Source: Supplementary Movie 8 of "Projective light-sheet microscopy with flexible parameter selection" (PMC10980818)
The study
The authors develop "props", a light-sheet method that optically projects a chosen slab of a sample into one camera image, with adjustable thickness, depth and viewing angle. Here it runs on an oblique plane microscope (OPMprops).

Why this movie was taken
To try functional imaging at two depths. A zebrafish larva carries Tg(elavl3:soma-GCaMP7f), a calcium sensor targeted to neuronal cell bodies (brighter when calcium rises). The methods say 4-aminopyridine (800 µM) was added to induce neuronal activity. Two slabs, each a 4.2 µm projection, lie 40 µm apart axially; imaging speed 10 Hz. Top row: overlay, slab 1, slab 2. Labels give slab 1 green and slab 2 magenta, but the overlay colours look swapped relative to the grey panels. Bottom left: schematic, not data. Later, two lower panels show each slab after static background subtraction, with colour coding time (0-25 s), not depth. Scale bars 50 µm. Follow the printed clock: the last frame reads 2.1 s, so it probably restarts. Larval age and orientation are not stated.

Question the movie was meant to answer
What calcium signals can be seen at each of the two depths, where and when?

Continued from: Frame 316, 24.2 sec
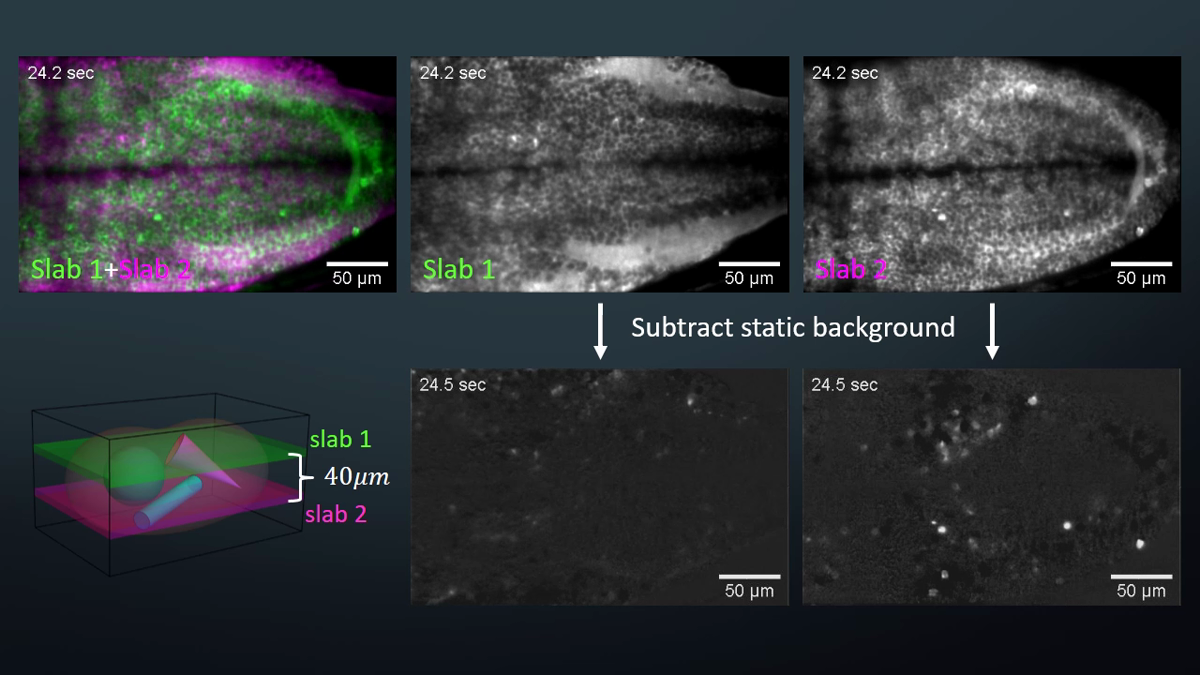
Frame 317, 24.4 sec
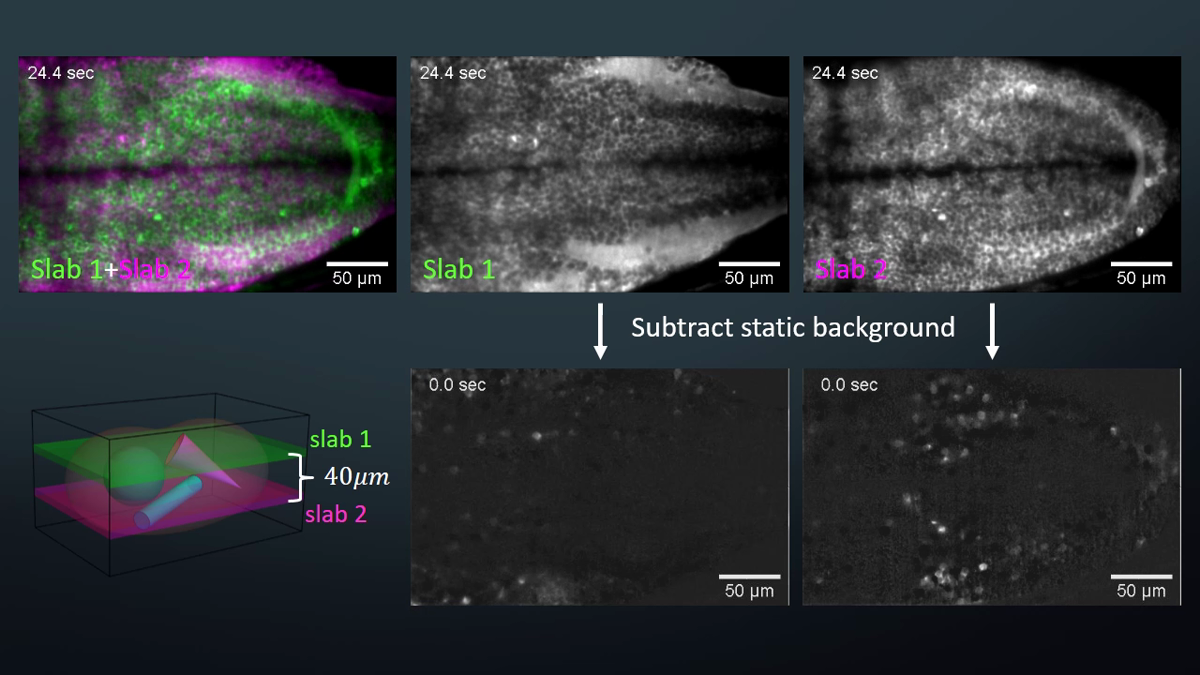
The difference between these views is a replay, not a 0.2 s change in the brain: the subtracted panels have returned to 0.0 s, while the unsubtracted slabs, still at 24.4 s, show almost no change. They now reveal how the recording began.

At that start, slab 2 neurons are already active in both halves, in a lateral cluster on one side and a looser group with a row of somata on the other. Slab 1 has fewer, fainter active somata. Resting fluorescence hid this activity in the unsubtracted opening, and 4-aminopyridine probably promotes it.

A soma near the midline is bright at both 0.0 and 24.5 s. It is dark between these times and switches on again with the second burst, so it fires repeatedly rather than holding high calcium. In contrast, the soma lateral to the burst group and two toward the rounded end are much brighter at 24.5 s, so they became active later. Cells at the rounded end go from bright to dark, perhaps as calcium falls, though bleaching or drift could contribute.

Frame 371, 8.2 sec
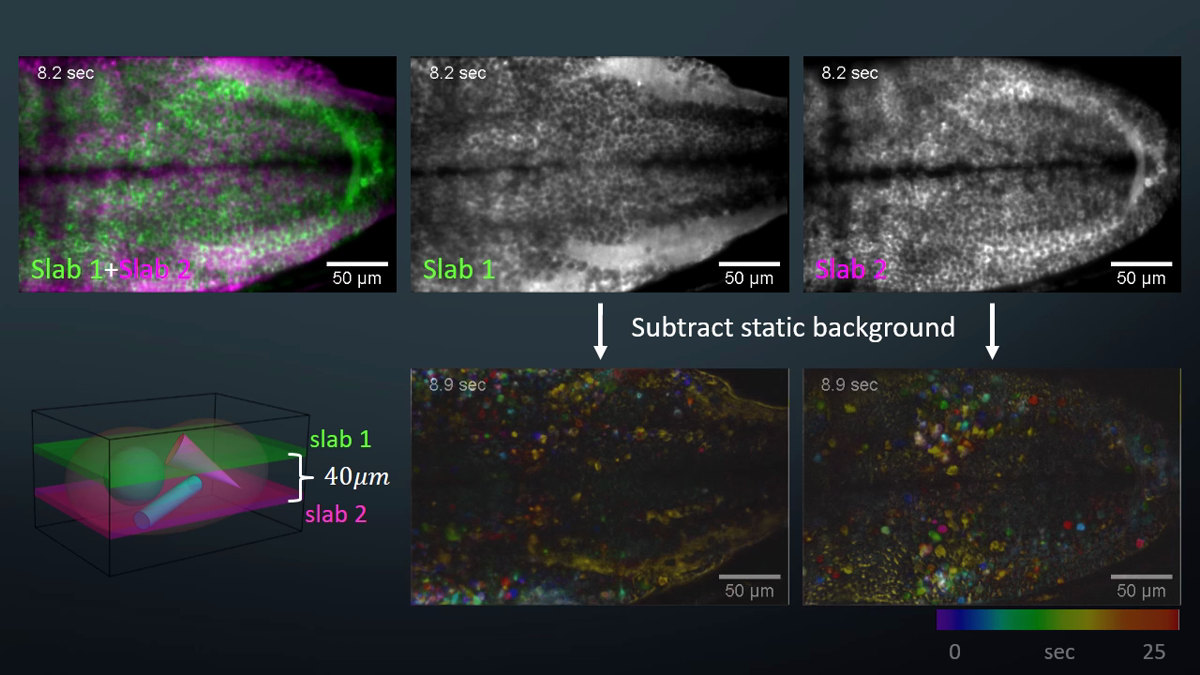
Slab 2 neurons let their opening activity subside unevenly, and a summary of the whole recording then shows two persistent hotspots. The lateral cluster in one half fades strongly between 0.0 and 2.9 s, while activity in the other half passes from lateral cells and their row to a few somata nearer the midline by 4.4 s. At about 1.8 s the rounded part of slab 2 shows a brief movement texture, and a few somata in that second half brighten with it. The soma inside the rim is brightest near 5 s and still at about half strength at 7 s.

The final view pools about 25 s by time, so it is not a sudden burst. Its hotspots, one in each half at similar levels, contain neurons active early, midway and late, which suggests locally hyperexcitable circuits under 4-aminopyridine. The rim soma lies close to a separate late-active cell, so nearby neurons need not fire together.

Slab 1 also contains many somata with differing times, concentrated toward its lateral edges. Burst-time texture and flank outlines in both slabs probably include twitch residue.

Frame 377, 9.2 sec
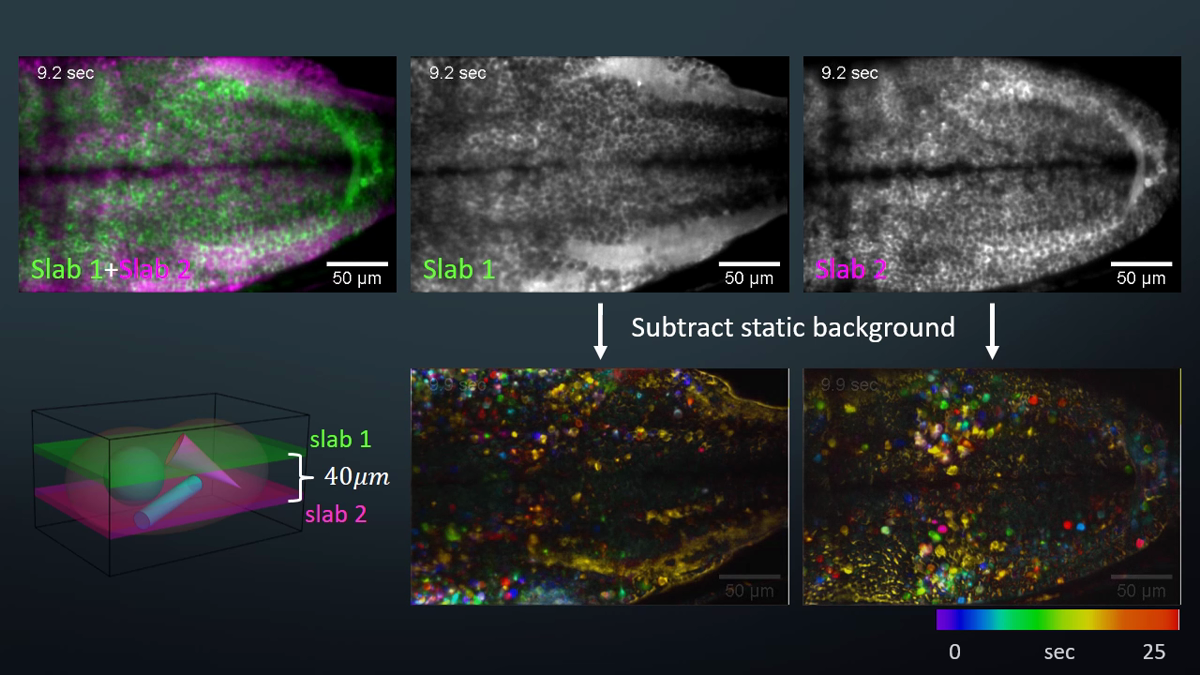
A few neurons switch on between 8.2 and 9.2 s while most of the tissue keeps its resting ring pattern. In slab 2 a lateral soma, in the half opposite the rim soma, steps up at about 8.9 s, and a slab 1 soma near the lateral edge of the same half rises more weakly from 8.4 s. Such isolated, abrupt onsets fit short bursts in single cells. The time summary is only fading in, so its growing brightness is not rising calcium, but it now separates cells active once from cells active repeatedly.

In slab 2, many somata carry the code of one period, as expected if calcium rose once and cleared. Several in the hotspot opposite the rim soma are pale, a mixture of times, so they probably fired repeatedly or held high calcium. One near the midline in the other half mixes early and late codes, which fits the soma seen bright at 0.0 and 24.5 s. Under 4-aminopyridine, a hotspot probably contains both repeatedly driven and briefly recruited neurons.

Slab 1's active somata are numerous along both lateral sides away from the tapered end, and sparse near the midline there, so its activity is more dispersed than slab 2's hotspots. Burst-time cells are common at both depths, supporting a shared event, although the twitch inflates that code, especially in the textured lateral patch of slab 2.

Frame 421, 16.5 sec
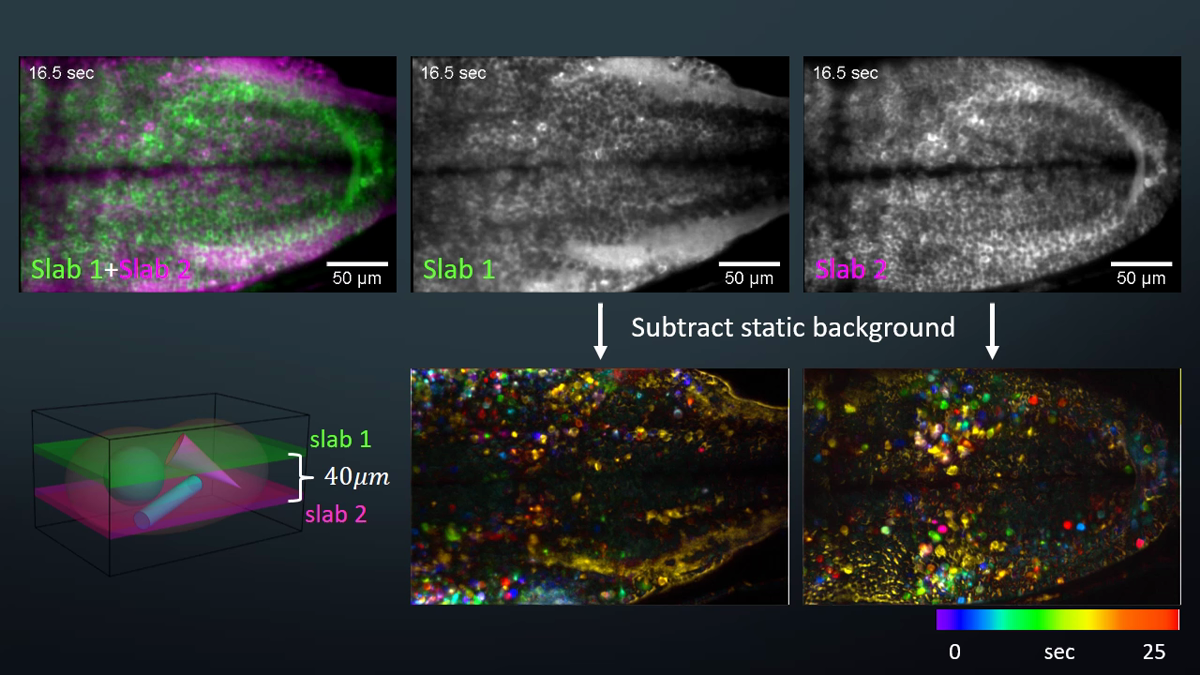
The same burst at both depths replays here, and the time summary, now unchanging, shows how it recruited neurons with different firing histories. Without background subtraction, slab 1 barely changes through 15.6 s, while a lateral cluster in one half of slab 2 brightens from about 12.5 s and gains another soma at 15.3 s. Somata in both halves step up at 16.0 s, and by 16.5 s slab 2's compact group is the brightest, with slab 1 somata active on both sides of the midline.

The slab 2 group sits within one of the summary's persistent hotspots. Some of its neurons carry mainly the burst's time code, especially toward the midline, so calcium probably rose in them chiefly during this event. Pale neighbours mix widely separated times. Slow calcium clearance would only blend adjacent times, so these cells were probably active in other episodes too, although overlapping or shifting cells could also mix codes.

The burst therefore probably drew in quieter cells around a circuit that was already excitable, as 4-aminopyridine would favour. Slab 1's active somata are more scattered, so both depths share the timing of the burst but not its layout.

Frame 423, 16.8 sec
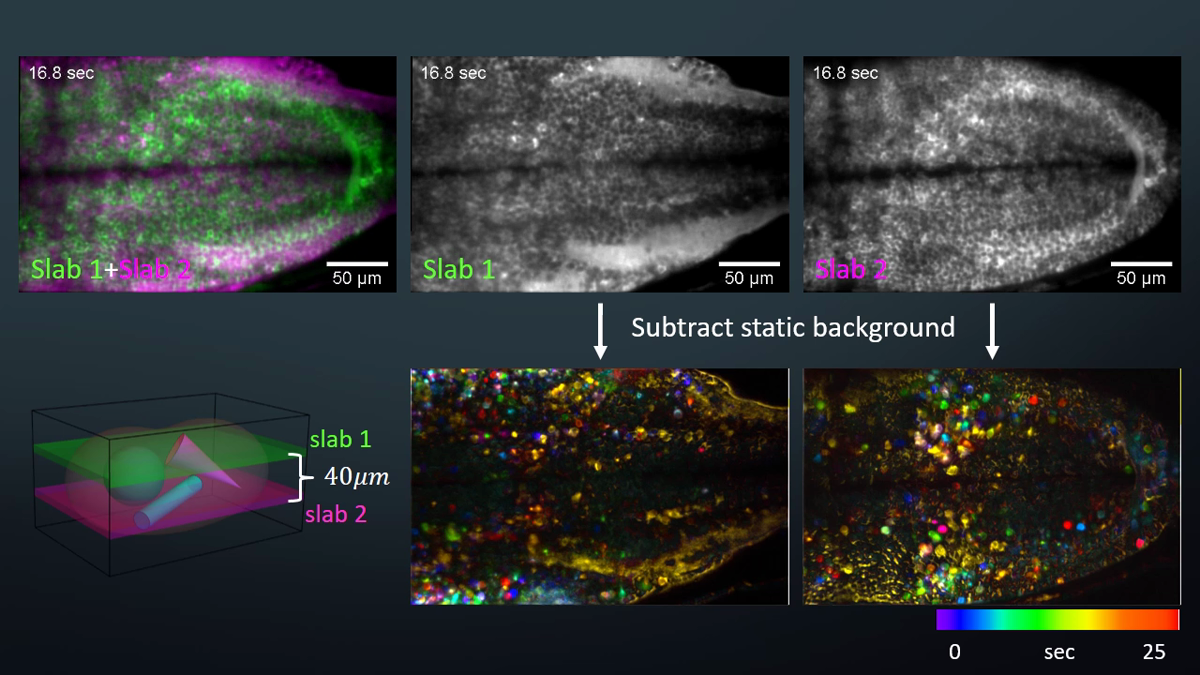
The same twitch replays here, and one slab 1 neuron beside the midline goes on gaining calcium through it. At 16.5 s this soma is only moderately bright, and by 16.8 s it is one of the brightest in the slab, while a neighbour that led at 16.5 s is already dimming and nearby rings keep nearly the same spacing. Brightening in place, and lasting after the jerk, fits firing during the burst better than cells sliding into the slab. The staggered peaks suggest that cells in this group fired at slightly different moments.

The slanted empty edge of slab 1 at 16.6 s suggests that software realigned the image, so part of the visible tilt is probably that correction, and the true movement may have been larger than it looks. The flanks still change outline while the somata hold position, so surrounding tissue probably shifted relative to the neurons, or another level entered the slab.

Slab 2 shows far less distortion, and its active group stays bright. The time summary is unchanged.

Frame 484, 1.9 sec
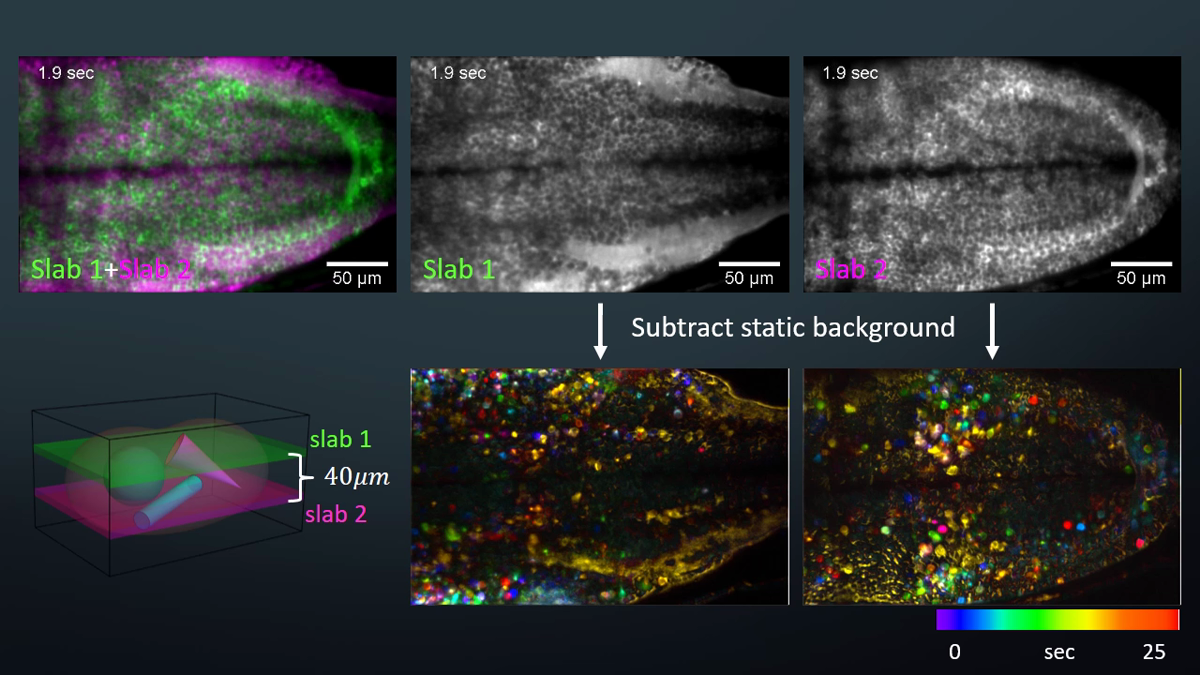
Neurons recruited by the burst clear their calcium again in this replay: the slab 1 soma beside the midline and slab 2's compact group are still bright at 18.4 s, then sink toward their surroundings, at somewhat under half of peak by 20.1 s. The clock later restarts, so the even ring pattern at 1.9 s shows the opening seconds, not a later resting state.

Before the restart, one slab 2 neuron toward the rounded end, in the half opposite the burst group, fires on its own. Its soma is inconspicuous at 21.7 s and switches on at about 22.9 s, while its neighbours barely change. The time summary, itself unchanging, marks a soma at the same place with a late code, so here code and calcium rise agree. A neighbour about 11 µm away, centre to centre, carries an early code and is the rim soma active from 4.6 s. Two nearby neurons therefore became active some 18 s apart, which suggests that even under 4-aminopyridine excitation does not automatically spread to the nearest cell.

At about 24.2 s the second shared burst replays: part of the compact group, single somata near the midline and at the rounded end of slab 2, and the slab 1 soma beside the midline brighten within one displayed interval. Excitation thus reaches distant cells at both depths at once while passing over many near ones.

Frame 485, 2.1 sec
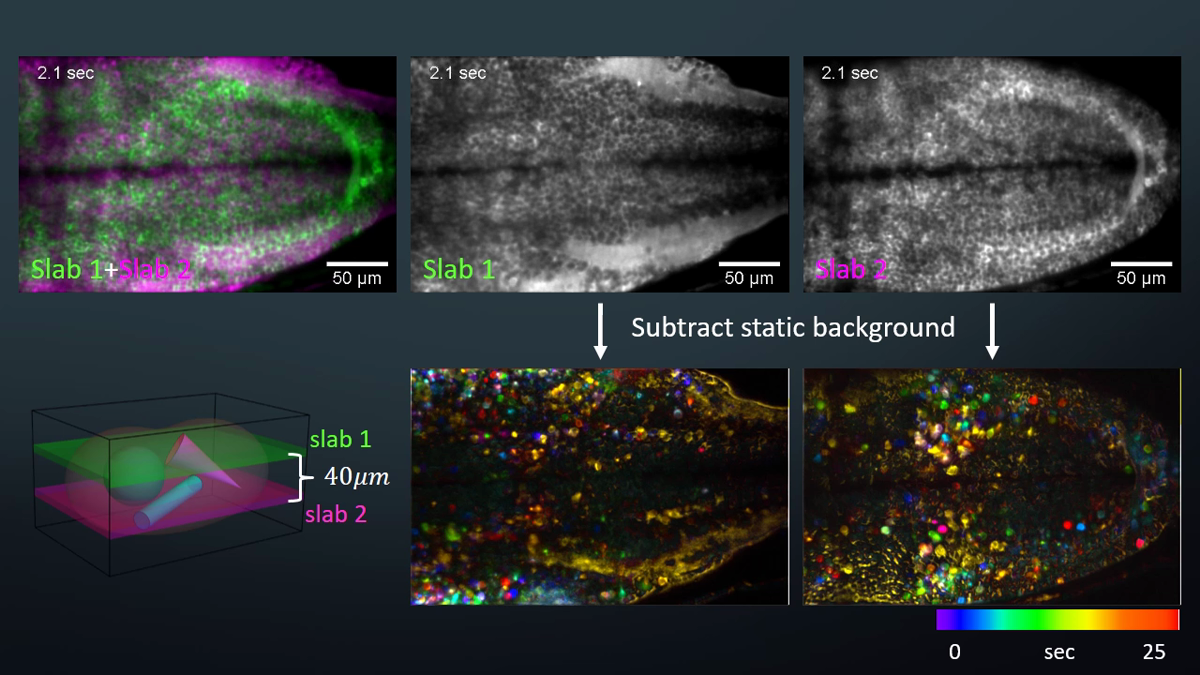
One slab 1 neuron near the lateral edge fires between 1.9 and 2.1 s, switching from rest to bright within a single displayed interval, while most somata at both depths stay as they were. In slab 2 a soma within the hotspot that will later hold the burst group has just brightened and stays bright. This is the replayed opening, and the earlier subtracted views showed further slab 2 neurons active in these seconds, so the steady look of the rest means partly that resting fluorescence hides small signals, not that the circuit is silent.

The unchanging time summary adds one detail for slab 1. Between midline and flank in one half, a loose row of somata runs along the body axis, several of them rings carrying the burst's code. They may be a column of connected neurons recruited together, though the twitch could also leave ring-shaped residue. The smooth flank carries that code over much of its area and most sharply along its edge, which fits movement, though calcium in neuropil could add to it.

Overall, 4-aminopyridine is accompanied by scattered firing, local hotspots and two bursts shared across depths; without an untreated larva, its contribution remains an inference.

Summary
Zebrafish brain neurons raise soma calcium when they fire, so GCaMP7f reports their activity at two depths. 4-Aminopyridine blocks potassium channels, which is known to prolong spikes and boost transmitter release; in other larvae it made activity spread relatively slowly across the whole brain (PMC5529444). The movie replays one recording of about 25 s. At 0.0 s slab 2 neurons are already active in both halves, and a lateral cluster fades by 2.9 s. Sparse firing follows, including a rim soma that switches on at 4.6 s and a lateral cluster strongest near 13 s. Further cells are recruited at about 15.3 s. From 15.8 to 16.8 s the larva appears to twitch, and from 16.0 s a burst involves both slabs and both halves, with one compact slab 2 group brightest. The group then dims to half in about 2.5 s, much as an isolated soma does. Single somata fire at about 21-23 s, and at about 24 s roughly 25 somata across both slabs step up together in a second, smaller burst. This suggests hyperexcitable circuits, though no untreated larva is shown.

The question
The movie answers this partly. Slab 2 shows sparse single-cell transients, two hotspots at similar levels in opposite halves, and a compact burst group near the midline. Slab 1 shows weaker, more dispersed activity, mostly along both lateral sides, with some beside the midline. Both depths share two bursts, at about 16 and 24 s; the time summary shows where and when cells were active. Unsubtracted views hide many events beneath resting fluorescence. After the twitch the subtracted panels' clock runs about 0.3 s behind the unsubtracted one, so late times are good only to that margin. Which depth led is unresolved, because the slabs may be captured sequentially. Twitch residue inflates the burst's time code, and brightness does not give spike counts.

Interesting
1. Slab 2's hotspots face each other across the midline, and before the burst their mean signals tended to run opposite (correlation about -0.7), though both are bright at times. In the anterior hindbrain a known circuit has lateral inhibitory clusters that project across the midline and helps set alternating turns (PMC4841782); whether these cells belong to it is unknown. Confidence is low, since slow trends in one short recording can give such a correlation. Longer recordings, then cutting commissural axons or silencing one side, would test it.

2. The first burst and the twitch begin almost together, while the second burst comes with only slight movement. The circuit could drive movement, receive sensory feedback from it, or be independent, since 4-aminopyridine also acts at neuromuscular junctions. Their coincidence is fairly certain; cause is not. Faster imaging with motor-nerve recording, repeated in paralysed larvae, would separate these.

3. Two slab 2 neurons beside the rim, about 11 µm apart, become active about 18 s apart, whereas distant cells at both depths join the second burst together. Neighbours may belong to different circuits. Confidence in the timing is good, but it rests on one event each. Repeated trials, cell-type labels and single-cell optogenetic stimulation could test their coupling.

